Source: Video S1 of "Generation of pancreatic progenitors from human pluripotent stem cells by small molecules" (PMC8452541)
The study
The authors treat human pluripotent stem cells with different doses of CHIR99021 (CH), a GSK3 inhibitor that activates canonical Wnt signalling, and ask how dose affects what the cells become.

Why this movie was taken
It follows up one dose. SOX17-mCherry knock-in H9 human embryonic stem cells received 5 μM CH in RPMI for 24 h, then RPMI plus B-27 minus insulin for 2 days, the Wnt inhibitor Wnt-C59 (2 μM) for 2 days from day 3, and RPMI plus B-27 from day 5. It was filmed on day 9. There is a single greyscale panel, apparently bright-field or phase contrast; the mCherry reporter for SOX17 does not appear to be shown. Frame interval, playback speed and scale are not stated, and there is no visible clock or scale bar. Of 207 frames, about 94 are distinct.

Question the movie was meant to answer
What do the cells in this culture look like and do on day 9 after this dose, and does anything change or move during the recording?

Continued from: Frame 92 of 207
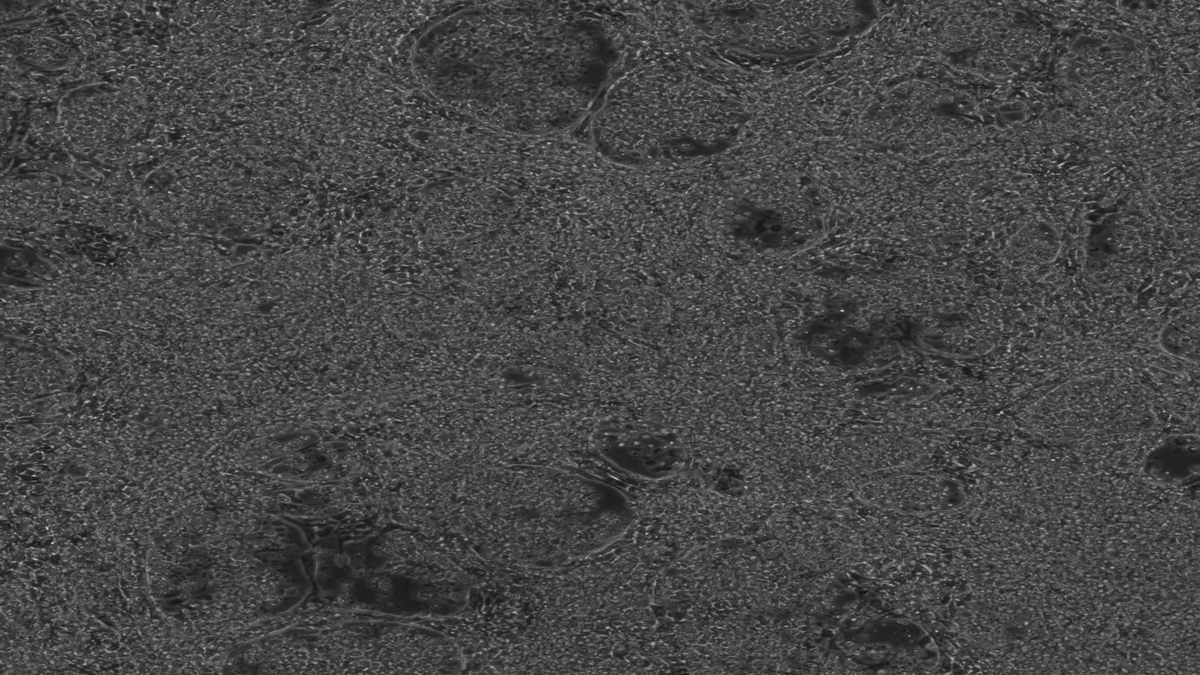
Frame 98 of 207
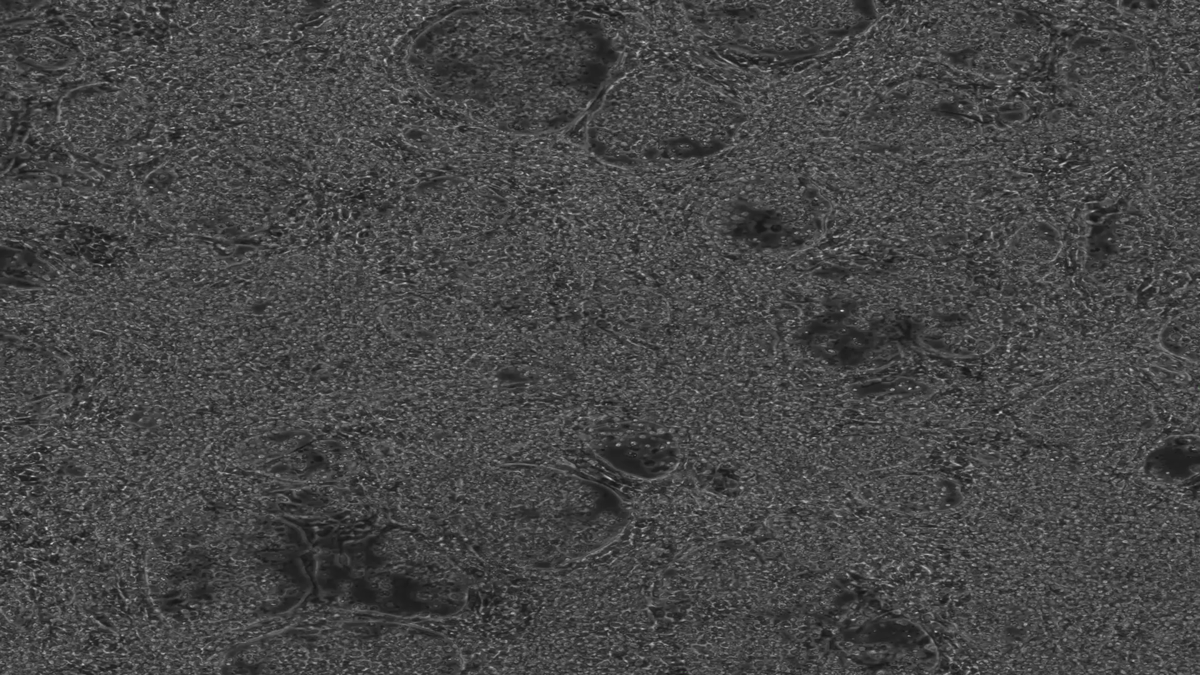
The sheet relaxes from its seventh contraction and is back at rest by the end. The small dark spot, the speckled pocket and the junction between the rounded territories are part-way home by frame 94 and have returned to their resting places by frame 98. The tissue beyond the dark patches, which moved first, is already back at frame 94. The recording repeats one picture in between, so no pause in the release can be read.

Relaxation thus follows the same order as contraction. In cardiomyocytes, SERCA and the sodium–calcium exchanger clear calcium in each cell after its own activation, so tissue activated earlier should release earlier; elastic neighbours and matrix then probably restore its position.

The return is graded: the small spot and the fainter one on its far side retreat furthest, the pocket and junction less, and the large patches hardly at all. Such a gradient means strain is spread across the connected tissue, with shortening and re-lengthening probably distributed between the mobile middle and the restrained patches, although active and passive cells remain indistinguishable.

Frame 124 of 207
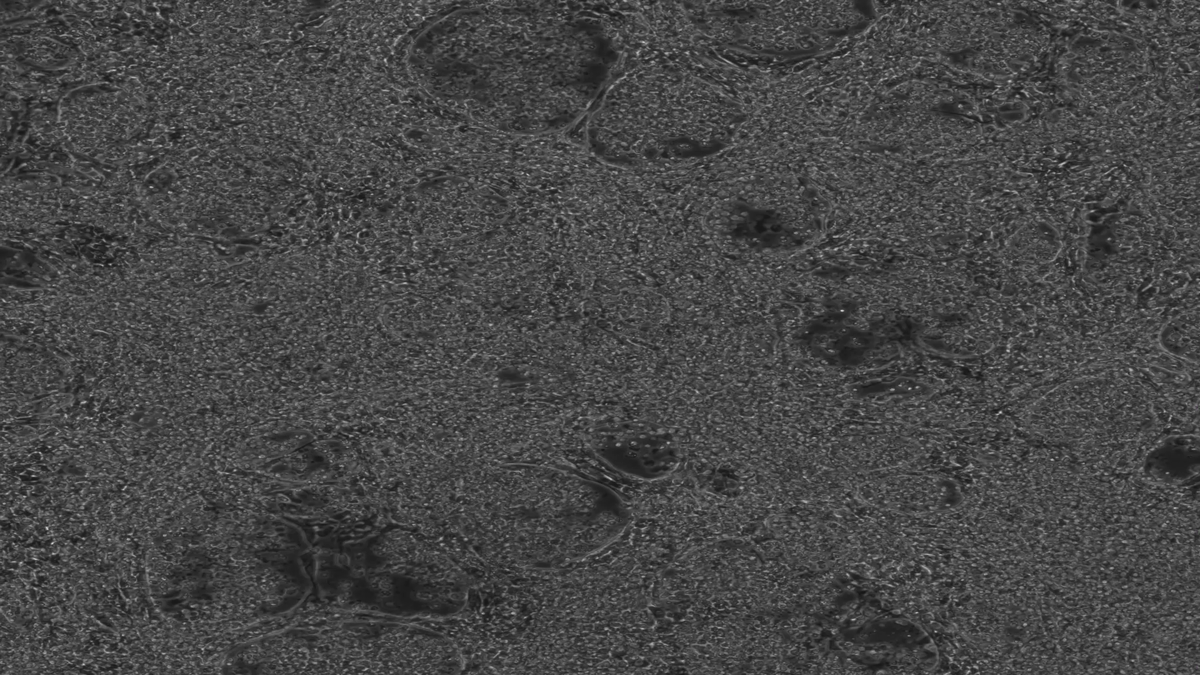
The sheet keeps beating: it makes a full eighth contraction, and a ninth is caught only as it relaxes. Tissue beyond the dark patches shifts first, at about frame 101; by frame 105 the small dark spot, the speckled pocket and the junction between the rounded territories are pulled nearly as far as in earlier beats, and all are back by frame 112. Almost the same resting picture then persists to frame 120, so the ninth onset is not shown. At frame 121 the middle is part-way home while the tissue beyond the patches has already returned, as expected late in a beat.

The tissue finishes almost where it began, with only the fainter spot on the far side still a little displaced. The 26 frames elapsed are just under two of the earlier intervals, so this return to nearly the same phase supports a steady rhythm. It also suggests that repeated loading has neither torn nor visibly rearranged the sheet. In cardiac tissue, adherens junctions and desmosomes carry such strain between cells; here, those junctions and matrix probably restore the same resting shape.

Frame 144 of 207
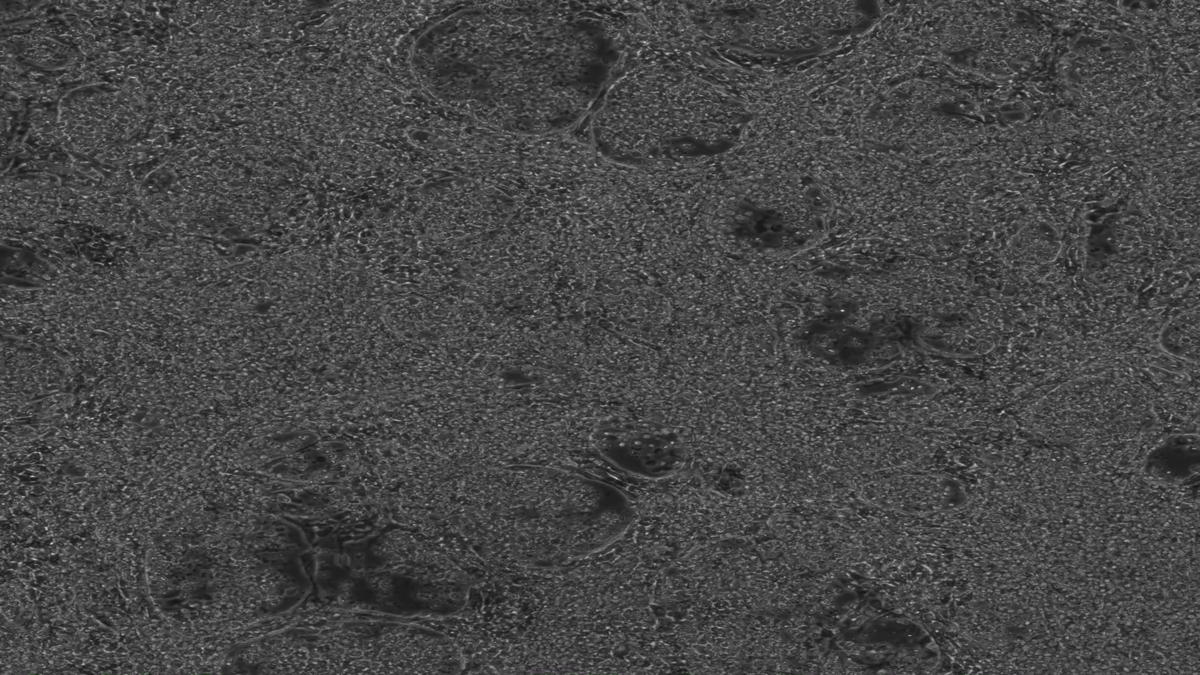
The sheet completes a tenth contraction and starts an eleventh. The middle is at rest at frame 126 while the tissue beyond the dark patches is already shifting; the speckled pocket and the junction between the rounded territories are displaced by frame 130, and the small dark spot and the fainter one behind it arrive by frame 133. All return at about frames 138–140. The far tissue leads again at frame 141, and by frame 144 the pocket and junction are fully displaced, with the spots still catching up and no recoil of the middle visible. The two pulls lie about 14 frames apart.

The pull is as large as before, so nothing suggests fatigue. The middle seems to stay displaced longer this time, but the recording repeats one picture there, so a longer contraction cannot be inferred. A pacemaker-like source still seems to capture the tissue each cycle, with calcium stores apparently refilling enough between beats to support another strong pull. The dark patch nearest the middle follows slightly, while the larger ones hardly move, probably because adhesion to the dish or matrix restrains them.

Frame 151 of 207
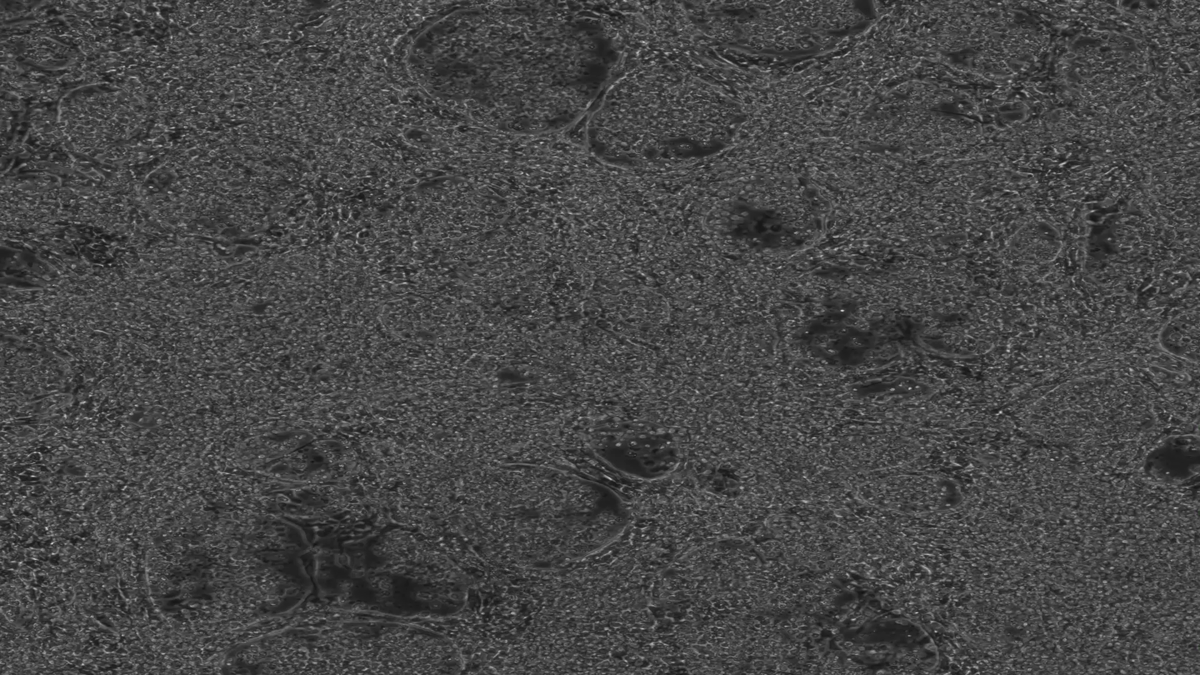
The sheet finishes its eleventh contraction and relaxes, and for a moment parts of it move in opposite directions. At frame 146 the speckled pocket and the junction between the rounded territories are already drawing back from the dark patches, while the fainter spot on the far side of the small dark spot is still advancing toward them. All of these are part-way home at frame 149 and nearly at rest by the end, though the tissue may not have settled fully.

One block being dragged would not do this; it fits a wave in which tissue reached earlier has begun to relax while tissue reached later is still being pulled. In cardiomyocytes, force fades cell by cell as calcium is cleared, leaving stretched junctions and matrix to pull the cells back.

The dark patch nearest the middle, which followed the pull slightly, also eases back, while the largest patches stay put. Its movement in both directions suggests that it is elastically tethered to the contracting tissue rather than firmly anchored.

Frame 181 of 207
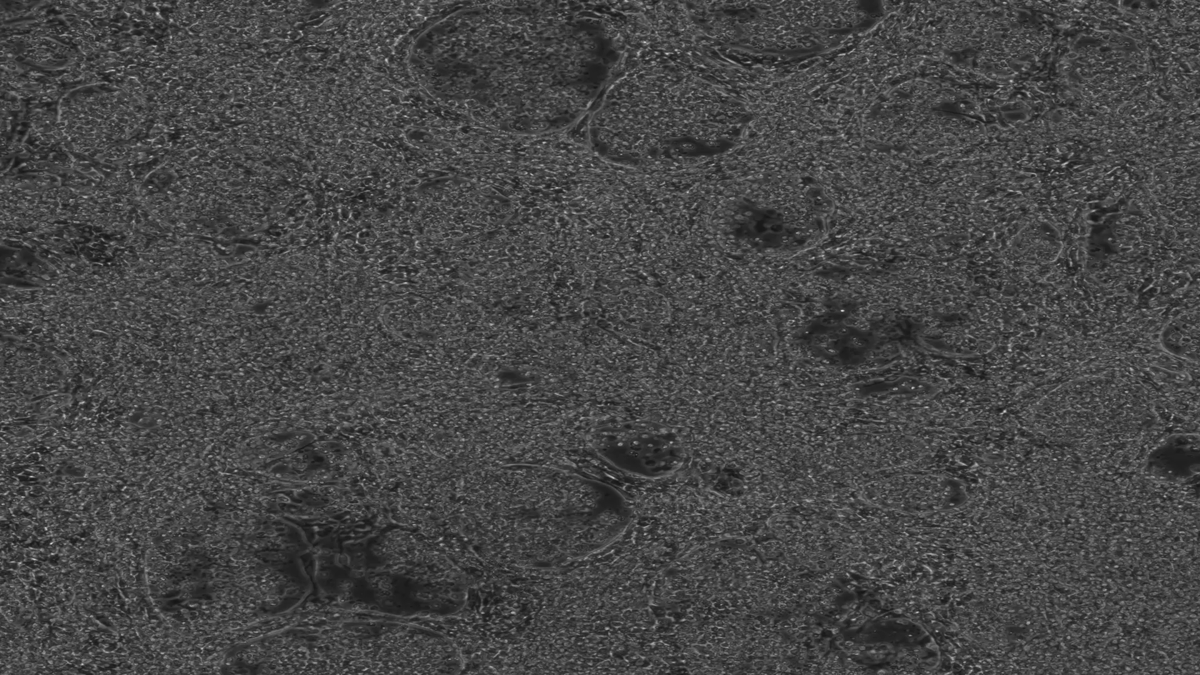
The sheet completes a twelfth contraction and is shown at the start of a thirteenth. Tissue beyond the dark patches shifts first, at about frame 154; the speckled pocket, the junction between the rounded territories and the small dark spot are displaced by frame 158, partly back by frame 161 and at rest by frame 166. At frame 170 the far tissue is at its furthest displacement again, the pocket has moved about half-way and the spot has only begun. Essentially that same picture then remains on view to the end of the interval.

This pattern, with the far tissue fully displaced and the middle just setting off, is how each beat starts, so the tissue is beginning a contraction and is not left over from the last one. It lies roughly one cycle after the previous start, which supports continued capture by one pacemaker-like source. The stillness that follows belongs to the recording, not to the cells: it cannot be read as a pause in beating, and another beat could have passed unseen. The territories and their borders are otherwise unchanged, so junctions and matrix are probably still restoring the sheet's shape after each cycle.

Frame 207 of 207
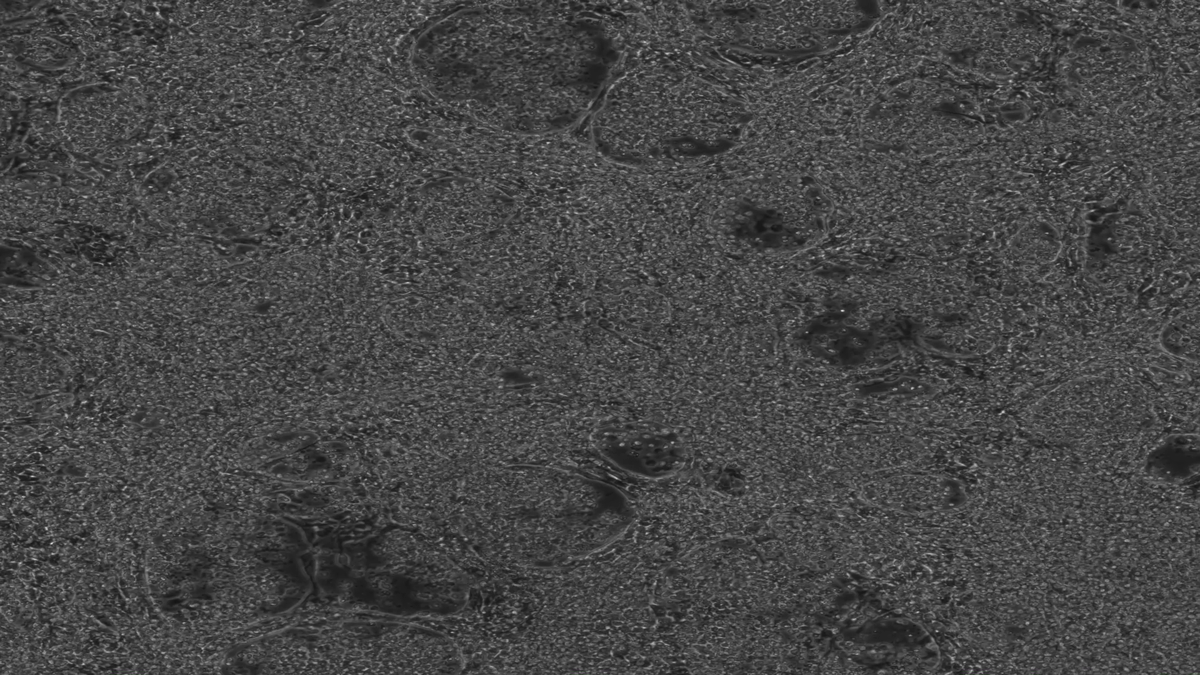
The sheet contracts twice more before the recording ends. The early-beat picture persists to frame 188, and the middle is then at rest at frame 189. Tissue beyond the dark patches shifts first at frame 191, and by frame 199 the small dark spot, the speckled pocket and the junction between the rounded territories are fully displaced. The release of that beat is not shown: at frame 204 the middle is near rest and the far tissue is already leading the next one. In the last frame the pocket and junction are fully displaced and the spot is following, so the movie stops mid-contraction. The largest dark patches hold their places.

These are the fourteenth and fifteenth visible contractions, and a sixteenth may be hidden while the picture stood still. Skipped and repeated pictures mean this interval cannot test the rhythm, but the order of movement is unchanged.

The territories and borders end the movie essentially unrearranged, so junctions and matrix have probably carried the strain elastically throughout. Spontaneous, coupled cardiomyocyte contraction remains the best explanation for this 5 μM culture, implying a mesodermal, cardiac outcome in at least part of it. Confirming that would need cardiac markers or calcium imaging, and the SOX17 signal to judge endoderm.

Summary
This confluent sheet contracts and recoils repeatedly, most likely because it contains spontaneously beating cardiomyocytes. Each contraction crosses the field as a wave. Tissue beyond the dark patches moves first, the speckled pocket and territory junction follow, and the small dark spot and the tissue behind it move last. The sweep takes about 7 frames, roughly half of a cycle of about 14 frames, and relaxation follows the same order. Fifteen contractions are at least partly visible, from the one starting near frame 4 to the one in progress at frame 207. A further one may be hidden while essentially one picture stays on view from frames 170 to 188. No real beat rate can be given.

The middle moves toward the side that contracts first, then returns close to its starting shape, as at frames 98 and 166. In cardiomyocytes generally, each action potential admits calcium, stored calcium amplifies it, and myosin pulls on actin; calcium removal then permits relaxation. Gap junctions probably carry the signal from cell to cell here, while matrix and adherens junctions probably return the strain elastically. None of these molecules is imaged.

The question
The movie clearly answers whether anything moves. On day 9, the culture is a dense sheet with curved-bordered territories and darker patches, and much of it contracts and relaxes rhythmically while the largest dark patches stay put. Frames 43, 45, 47 and 50 best show one wave crossing the tissue; frames 1–64 best show repetition. No lasting rearrangement is evident. The long stillness after frame 170 belongs to the recording and is not a pause in beating.

It answers only partly what the cells are. Repeated, propagating beats strongly favour electrically coupled cardiomyocytes in at least part of the culture, but not their proportion or whether endoderm is present. One movie without other doses cannot show that 5 μM caused this outcome.

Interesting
1. The movement travels in one direction in every beat whose start is shown. At frame 146 tissue nearer the source is already relaxing while tissue further away is still being pulled. The order of movement is clear; that it follows an electrical wave is probable, because in other human cardiomyocyte sheets contraction did not always start in the order of excitation (PMC7511828), and passive, viscous pulling could add delay. Voltage or calcium mapping of the same field would decide.

2. The largest dark patches barely move although tissue on both sides of them does. They may be non-contractile or better anchored. The contrast is clear, but its cause is uncertain. Traction-force mapping, followed by troponin T and SOX17 staining of the same field, would test it.

3. The beat keeps a similar interval and path, suggesting that one pacemaker-like source, lying toward or beyond the side that moves first, captures the tissue. Regularity is well supported over the first eight beats; a single source is a guess. In human embryonic stem-cell cardiomyocytes, a small group of pacemaking cells drives its neighbours through gap junctions (PMC5339708), so gap-junction blockade should break up the wave. Pull and return take similar times at this sampling, so slow calcium removal, expected in immature cells, cannot be judged without faster imaging.

